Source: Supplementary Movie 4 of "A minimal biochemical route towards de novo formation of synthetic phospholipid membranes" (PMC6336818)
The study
The authors work with a cell-free system built around FadD10, a soluble mycobacterial enzyme that makes fatty acyl adenylates from fatty acid and ATP. They test whether it can be used with amine-functionalized lysolipids in work on artificial membranes. No living cells are filmed.

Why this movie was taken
It is one of the microfluidic experiments on pre-formed giant vesicles under continuous precursor supply. The vesicles are initially made of a synthetic phospholipid (phospholipid 3), enclose FadD10 (partly Alexa Fluor 488-labelled) and ATP, and are trapped in a PDMS chamber. A solution of lysolipid 4, sodium dodecanoate, ATP and MgCl2 flows past and enters the chamber by diffusion; flow starts just after the first image. Osmolarities were matched beforehand. Single panel, greyscale: Texas Red channel (Texas Red DHPE, a membrane dye), spinning disk confocal, intensity shown on a logarithmic scale. Frames 5 min apart, 37 °C, printed clock (h:min) 00:00 to 11:30. Scale bar 20 µm.

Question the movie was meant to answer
What happens, if anything, to the size, shape and number of the vesicles while precursors are supplied, and when?

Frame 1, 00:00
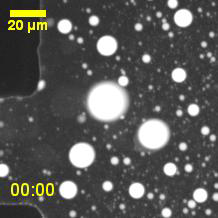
These giant vesicles are cell-sized compartments bounded by phospholipid 3 and loaded with FadD10 and ATP. FadD10 uses ATP, with magnesium, to activate dodecanoate as dodecanoyl-AMP. The amine of lysolipid 4 can then attack this adenylate, releasing AMP and joining the second chain through an amide bond to give a two-chain phospholipid. Both precursors are single-chain amphiphiles that probably enter the membrane readily, so lipid made by the trapped enzyme could be added to the bilayer around it.

The experiment asks what a sustained supply does. New lipid would add area, but a larger sphere also needs water and solute to enter; otherwise the surplus should appear as floppiness, tubes or buds. Precursor insertion alone could also add area, while too much lysolipid could dissolve membranes.

Supply has not yet begun, so this is the baseline. The vesicles rest between the PDMS walls as a very mixed population, from specks of about a micrometre to one about 22 µm across. The larger ones are round, with no obvious tubes or buds. A faint sheet already lies beside the second-largest vesicle, probably membrane spread on the chamber surface, so some spreading precedes supply. A small vesicle touches the largest but remains distinct. Texas Red DHPE saturates the larger vesicles on this log scale, hiding their interiors and lamellarity.

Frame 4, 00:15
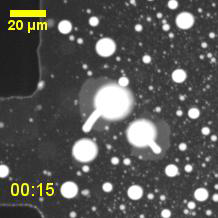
The two largest vesicles now have more membrane than their spherical bodies can hold, and each has pushed out a thick, blunt tube, about 12 and 7 µm long. Both were still round at 00:10, so the tubes formed within five minutes. Their bodies have narrowed by roughly 1 µm, which suggests that stored membrane or volume went into the new shapes. Most other vesicles stay round, but nearly all look about 2 to 6% narrower than at the start, so slight water loss is possible, although focus could contribute to so small a change.

Faint, sharp-edged sheets widened beside the same two vesicles before the tubes appeared. They are evenly bright with no rim, so they are probably thin membrane spreading on the chamber surface rather than new compartments.

Membrane area is probably rising relative to volume. Lysolipid and dodecanoate entering the outer leaflet could bend it outward this quickly; FadD10-dependent synthesis may contribute, as may stored lamellae or water loss. The frames cannot separate these, and they do not yet show net growth.

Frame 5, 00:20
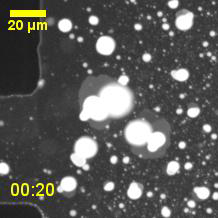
Outgrowth is now general: most of the larger vesicles have pushed out lobes within five minutes, which points to a shared cause such as the arriving precursors. A few, including a round vesicle about 10 µm across, still hold out.

The two vesicles that made tubes have moved on. Each tube has given way to a broad lobe, about 14 and 8 to 10 µm wide, carrying a smaller knob, while the parent bodies have lost roughly 2 µm in diameter since the start. The bodies are probably passing contents into their lobes. If the parts are near-spherical, the largest vesicle holds about its original volume under roughly a quarter more membrane. The second- and third-largest instead seem to hold somewhat less volume under little more membrane, so water loss may have freed surplus there.

Added membrane, unpacked membrane and water loss therefore all remain possible. The established surface sheets have not retracted, so they are not an obvious source, and new faint patches flank several other vesicles. Vesicles in the same study's control with an unreactive lysolipid also carry lobes and flat patches within 35 minutes, so this early response probably does not require synthesis. Whether any lobe has separated cannot be judged in these saturated images.

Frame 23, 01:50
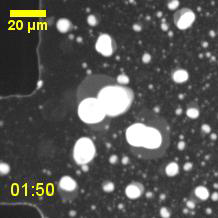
The vesicles have changed from rapid outgrowth to slow rounding without dividing. Most of the change was over by 00:35: the largest vesicle's knob had merged into its lobe, the second had become a broad peanut, and the 10 µm holdout had lost its roundness. Since then, the third-largest has smoothed into an egg about 12 by 15 µm.

Broad lobes replacing narrow knobs suggest that the early outward curvature relaxed. Chain-bearing lysophosphatidylcholines stay in the outer leaflet for many hours (PMC10598287), so if lysolipid 4 behaves alike, conversion to two-chain phospholipid is a likelier relief than lysolipid crossing to the inner leaflet. Slight swelling could also do this, but overall footprints show no gain since 00:35. By then the largest vesicle's body had shrunk to about the size of its lobe, leaving little net area gain and perhaps less volume, so early outgrowth has not become sustained growth.

Many vesicles now carry faint, smooth-edged crescents, probably membrane with fewer layers than the bright bodies, which would fit unpacking of stored lamellae. The largest faint patch has rounded its scalloped edge but stays evenly bright without a rim, so it still reads as a surface sheet, its edge perhaps smoothed by line tension.

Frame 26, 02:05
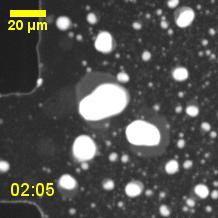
The vesicles are undoing their outgrowths: body and lobe of the largest have opened into one elongated compartment, so the budding has not increased vesicle number. One side of its waist filled within five minutes, while the opposite notch lingered until 02:00 before flattening. The neck widened from about 11 to 16 µm. Gradual opening probably means the lobe had stayed connected, although fusion of two touching vesicles between images is possible.

The second-largest vesicle lost its peanut waist and the third-largest went from about 12 by 15 to 13 by 14 µm, which argues for a shared cause. Footprints barely changed, so this is reshaping rather than clear growth. A rounder body needs less membrane for its volume: either water entered, making vesicles taller unseen, or surplus membrane left the bright surface. Relaxing leaflet asymmetry could have lowered the cost of opening necks. The large faint patches persist, so these bodies are not rounding by obviously reabsorbing them.

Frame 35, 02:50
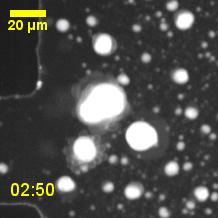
Membrane outgrowth has resumed in a new form: the third-largest vesicle is surrounding itself with a foam of small, thin-walled lobes. A faint bulge at 02:10 became a scalloped collar by 02:30 and is now a cluster about 23 µm across, with lobes of roughly 2 to 4 µm. The largest vesicle followed from about 02:40, so onset varies between vesicles.

The third vesicle's bright body stays about 13 by 14 µm, which argues against it simply breaking up. The two-hour delay and steady spread fit accumulating FadD10-made phospholipid better than immediate precursor insertion. The same study's control, fed an unreactive lysolipid, shows no comparable foam at this time, which supports a need for the reactive precursor, but lysolipid-driven unpacking of lamellae hidden by saturation remains possible. Whether the lobes are still attached is unclear.

Meanwhile the second-largest vesicle has rounded to about 17 µm, keeping a small tip, with no gain in footprint. Another has rounded from about 11 by 7 to 10 by 8 µm; softer focus makes its faint crescent hard to judge. One small vesicle by the upper chamber corner has begun to shrink.

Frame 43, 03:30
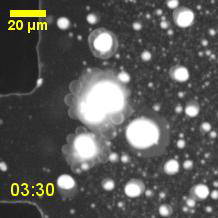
The vesicles are now inflating their outgrowths into rounded, thin-walled compartments. Lobes around the largest have grown from indistinct foam to separate rings up to about 6 µm across, clear by 03:15, and the third-largest's cluster has widened to about 26 µm. Another vesicle's faint crescent has extended into a complete shell about 16 µm wide around its bright body, and several smaller vesicles have slightly wider faint outlines, partly because focus sharpened. Whether lobes have detached remains unclear.

Bright rims suggest closed, fluid-filled compartments with few bilayers, so water and solute must have entered or come from the parents. If the feed contains no dye, their Texas Red DHPE came from existing membrane. FadD10-made phospholipid probably expands this membrane, although unpacking remains possible: the largest body has regained a waist.

The patch beside the second-largest stays uniform and essentially rimless, as a surface sheet should. The extra specks by 03:25 appear field-wide, probably through refocusing rather than vesicle birth.

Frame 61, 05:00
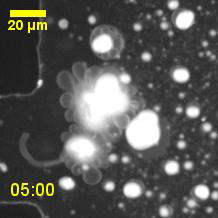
Membrane is now accumulating faster than the vesicles can hold it as spheres. Between 04:15 and 04:30 the third-largest sent out a tube about 3.5 µm wide, which lengthened from roughly 12 to 33 µm by 05:00. If cylindrical, its area is over half that of a 13 µm sphere, yet the parent body has mainly stretched. The second-largest, round at first, has pushed out a broad lobe and its bright footprint has grown by about a third, so both membrane and enclosed fluid have probably increased: this is the clearest growth of a main body so far.

The largest vesicle's cluster has widened by several micrometres, with lobes up to roughly 8 by 11 µm, while its bright core became irregular and partly dimmer. That suggests dense, multilayered membrane is opening into thin compartments. FadD10-made phospholipid probably supplies and drives this expansion, but unpacking contributes area, so synthesis cannot be measured here.

One thin shell has swollen to about 18 µm, pushing its bright body aside. Two smaller vesicles near the chamber corners are instead shrinking, the upper one from about 7 to 5 µm and the lower one losing its faint crescent, while neighbours deeper in the chamber hold their size. Lysolipid may be dissolving the exposed ones. No lobe has clearly separated.

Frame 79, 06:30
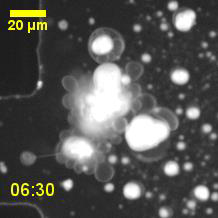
The third-largest vesicle has turned its tube into a near-spherical bud on a thin tether, the closest approach to division so far. Its far end swelled as the stem thinned from about 05:30, leaving a bulb roughly 9 µm wide by 06:00. Tube and bulb enclose similar estimated volumes, but the bulb needs about 30% less membrane, so surplus probably returned to the parent, whose body stretched. The tether persists, so they have not separated.

Thin-walled compartments are still being remodelled: the largest vesicle lost some lobes and raised new ones up to 10 µm across on its other side, while its bright knob lengthened by about 6 µm. The second-largest formed a rimmed compartment beside its lobe from about 06:00 while its bright footprint grew by roughly another tenth. Its lower patch has also gained a rim, so a surface sheet no longer explains all of it.

The small vesicle by the lower chamber corner shrank from about 8 to 6 µm and became angular, whereas most small vesicles farther in changed little. Larger lumens, if equally loaded, hold more FadD10 per membrane area, which favours synthesis; more hidden lamellae would also fit. Small vesicles with little synthesis may be less able to offset dissolution by lysolipid.

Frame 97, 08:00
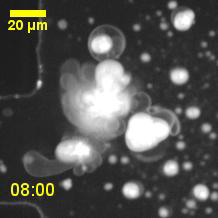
The third-largest vesicle has not completed its division: a second, wider outgrowth has overtaken the tethered bud. A lobe swelled from its body by 07:30 and stayed short until 07:55; then, within five minutes, its tip jumped roughly 12 µm to the almost stationary bulb. It is now a curved pouch about 10 µm wide with the bulb as a brighter spot at its tip and no tether visible. The pouch may have merged with the bulb, or merely overlaps it. So fast an extension probably used slack membrane and fluid already in the lobe and parent, not lipid made in those minutes.

Thin compartments are also coarsening. The largest vesicle's small lobes have given way on one side to a broad, smooth-edged apron and longer fingers, without the cluster widening much. Merging small compartments frees membrane relative to volume, so such remodelling needs little new lipid.

The second-largest vesicle's rimmed compartment has collapsed into a narrow hook, presumably losing fluid to its parent or surroundings, and its bright footprint has nearly stopped growing. The thin-shelled vesicle and most smaller ones barely changed, while the shrunken ones near the chamber corners kept fading, so continued supply is not producing uniform visible growth.

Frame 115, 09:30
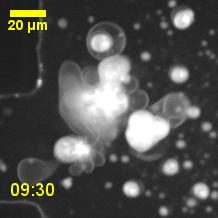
The second-largest vesicle has reinflated its collapsed hook into a pouch roughly 20 µm across. It filled from 08:15, while its curved inner edge rounded into a nearly complete ring about 13 µm wide by 09:30. The hook may have been a folded cup whose mouth has narrowed, enclosing an inner compartment, although two overlapping compartments would look similar. My fluid-loss explanation for the hook is therefore less certain.

The third-largest vesicle is repeating its tube-to-bulb sequence: its pouch has swollen at the far end to about 14 µm and tapers toward the body, without clear separation. The earlier bulb lay outside the pouch again by 08:05, so the two had mainly overlapped; it then dwindled to a small spot on the pouch by 09:30, perhaps absorbed. The largest has broadened its fingers into one smooth lobe. A 10 µm thin-walled compartment beside its knob sharpened out of haze at 08:45 and was lost within minutes, so it probably drifted through focus.

The thin shell is about 21 µm wide, up from 18 at 05:00, roughly 30% more area if spherical. Its bright body looks slightly smaller, though general fading of the dye contributes. That fits synthesis, with hidden lamellae possibly contributing. Most smaller vesicles keep their outlines.

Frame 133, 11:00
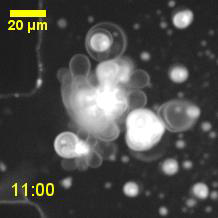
The third-largest vesicle has probably divided. Its pouch swelled and its taper toward the parent shortened to a faint wisp by 10:45. Between 10:55 and 11:00 the pouch left its place, and a thin-walled body of similar size and brightness appeared roughly 10 µm farther from the parent, against the PDMS wall and partly outside the field. Nothing lay there before, so the pouch most likely broke free intact and was carried there, by flow or release of tension. The separation itself fell between frames, an invisible tether cannot be excluded, and the clock overlay covers part of the body.

The parent is now a rimmed sphere about 14 µm across beside a bright knob. It is dimmer, but a neighbour that kept its shape faded about as much, so dimming alone does not show loss of layered membrane.

The largest vesicle re-divided its smooth lobe into fingers from 09:45, and one side compartment widened from about 7 to 10 µm between 10:30 and 10:45. Its bright upper knob now shows separate lobes, again suggesting unpacking. Inside the thin shell, the bright body has raised its own thin compartment.

The second-largest vesicle's pouch shifted back and forth, indicating slack membrane rather than steady growth, while its body smoothed out a notch. Most smaller vesicles kept their outlines, so growth remains concentrated in large vesicles.

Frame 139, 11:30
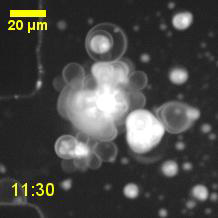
The largest vesicles are still reshaping thin membrane at the end of the supply period. The largest vesicle's left flank split into lobes around 11:05 to 11:15, then smoothed again by 11:25. One finger meanwhile rounded into a compartment about 12 µm across, with a smaller one emerging beside it. Such reversible remodelling needs little new lipid.

The third-largest vesicle's pouch has not returned: the thin-walled body against the PDMS wall stays there through 11:30, rounded and rimmed, with no visible link to the parent. That strengthens the case for division, although an unseen tether remains possible. The parent gained bright clumps inside as its sphere narrowed slightly, perhaps as layered membrane from its knob folded inward. A rimmed 12 µm compartment beside it blurred and sharpened again between frames, so some other apparent losses and births are focus changes.

The thin shell and most small vesicles held steady. Overall, large vesicles spread far more visible membrane, enclosed new compartments and probably released one. In the same study's control with an unreactive lysolipid, vesicles were instead reduced to small remnants by about 06:00. Survival and late growth here therefore favour sustained phospholipid synthesis, while unpacked lamellae probably supplied part of the membrane.

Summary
Giant vesicles of phospholipid 3 enclose FadD10, which activates dodecanoate with ATP so that it can acylate lysolipid 4. New two-chain lipid can then join the surrounding membrane.

The larger vesicles began round. Between 00:10 and 00:20 they pushed out tubes and lobes, probably because precursors entered the outer leaflet, perhaps with slight water loss. The same study's control with an unreactive lysolipid also shows lobes and flat surface patches early, so this phase probably needs no synthesis. By 02:05 many outgrowths were rounding or reopening into their parents. From about 02:10 to 02:50 the third-largest and then the largest vesicle began a slower phase, raising foams of thin-walled lobes that had become rimmed compartments by 03:30.

Tubes, bulbs and pouches followed from 04:15 to 11:30, and by 11:00 one pouch had probably broken free. The control shows no comparable foam and is reduced to small remnants by about 06:00. The late phase therefore fits accumulating FadD10-made lipid, although stored lamellae probably contributed. Late dimming of bright bodies largely follows a general fading of the dye.

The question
Shape changes are clear: round vesicles (00:00) become lobed (00:20 to 01:50), then surrounded by thin compartments (03:30), and later carry pouches, fingers and nested shells (08:00, 11:30).

Size increases clearly in some larger vesicles, mainly after about 02:10. The second-largest kept its bright footprint until about 02:50, then gained roughly 60% by 08:00 and levelled off. One vesicle about 11 µm wide ends inside a shell about 22 µm wide. Many smaller vesicles show little growth. Two near the chamber corners shrink, mostly between 02:05 and 06:30: initially about 8 and 10 µm wide, they are only about 5 µm by 08:00, and many specks fade.

Number probably rises by at least one. The third-largest vesicle's pouch left its place between 10:55 and 11:00, and a similar thin-walled body then lay against the chamber wall until the end. The separation fell between frames and a hidden tether is possible. Other lobes form, merge or pass through focus, so no full count is possible. The movie alone cannot show how much growth comes from synthesis.

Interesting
1. The thin shell implies water entry. If roughly spherical, it encloses about eight times the starting volume despite initially matched osmolarity. Precursors may make membranes leaky to solutes, or the reaction may add osmolytes. I am fairly confident of swelling, but not of its cause. Z-stacks, trapped dyes of different sizes and inactive FadD10 would test this.

2. Small vesicles near the chamber corners shrink while larger neighbours expand. Lysolipid may dissolve those that make too little phospholipid to compensate, as the dissolving control suggests, or their lipid may move to larger vesicles. My confidence in shrinkage is moderate and in its cause low, because bleaching and the log display also affect apparent size. Two-dye populations and lysolipid-only flow, followed by z-stacks, would distinguish these.

3. The third-largest vesicle twice made an outgrowth that swelled at its far end and tapered toward the parent; the second probably detached. Excess membrane with limited volume, or leaflet asymmetry, could favour this route, and flow may have helped the final break. Faster 3D imaging, photobleaching across the neck and changed osmolarity would test connection and mechanism.

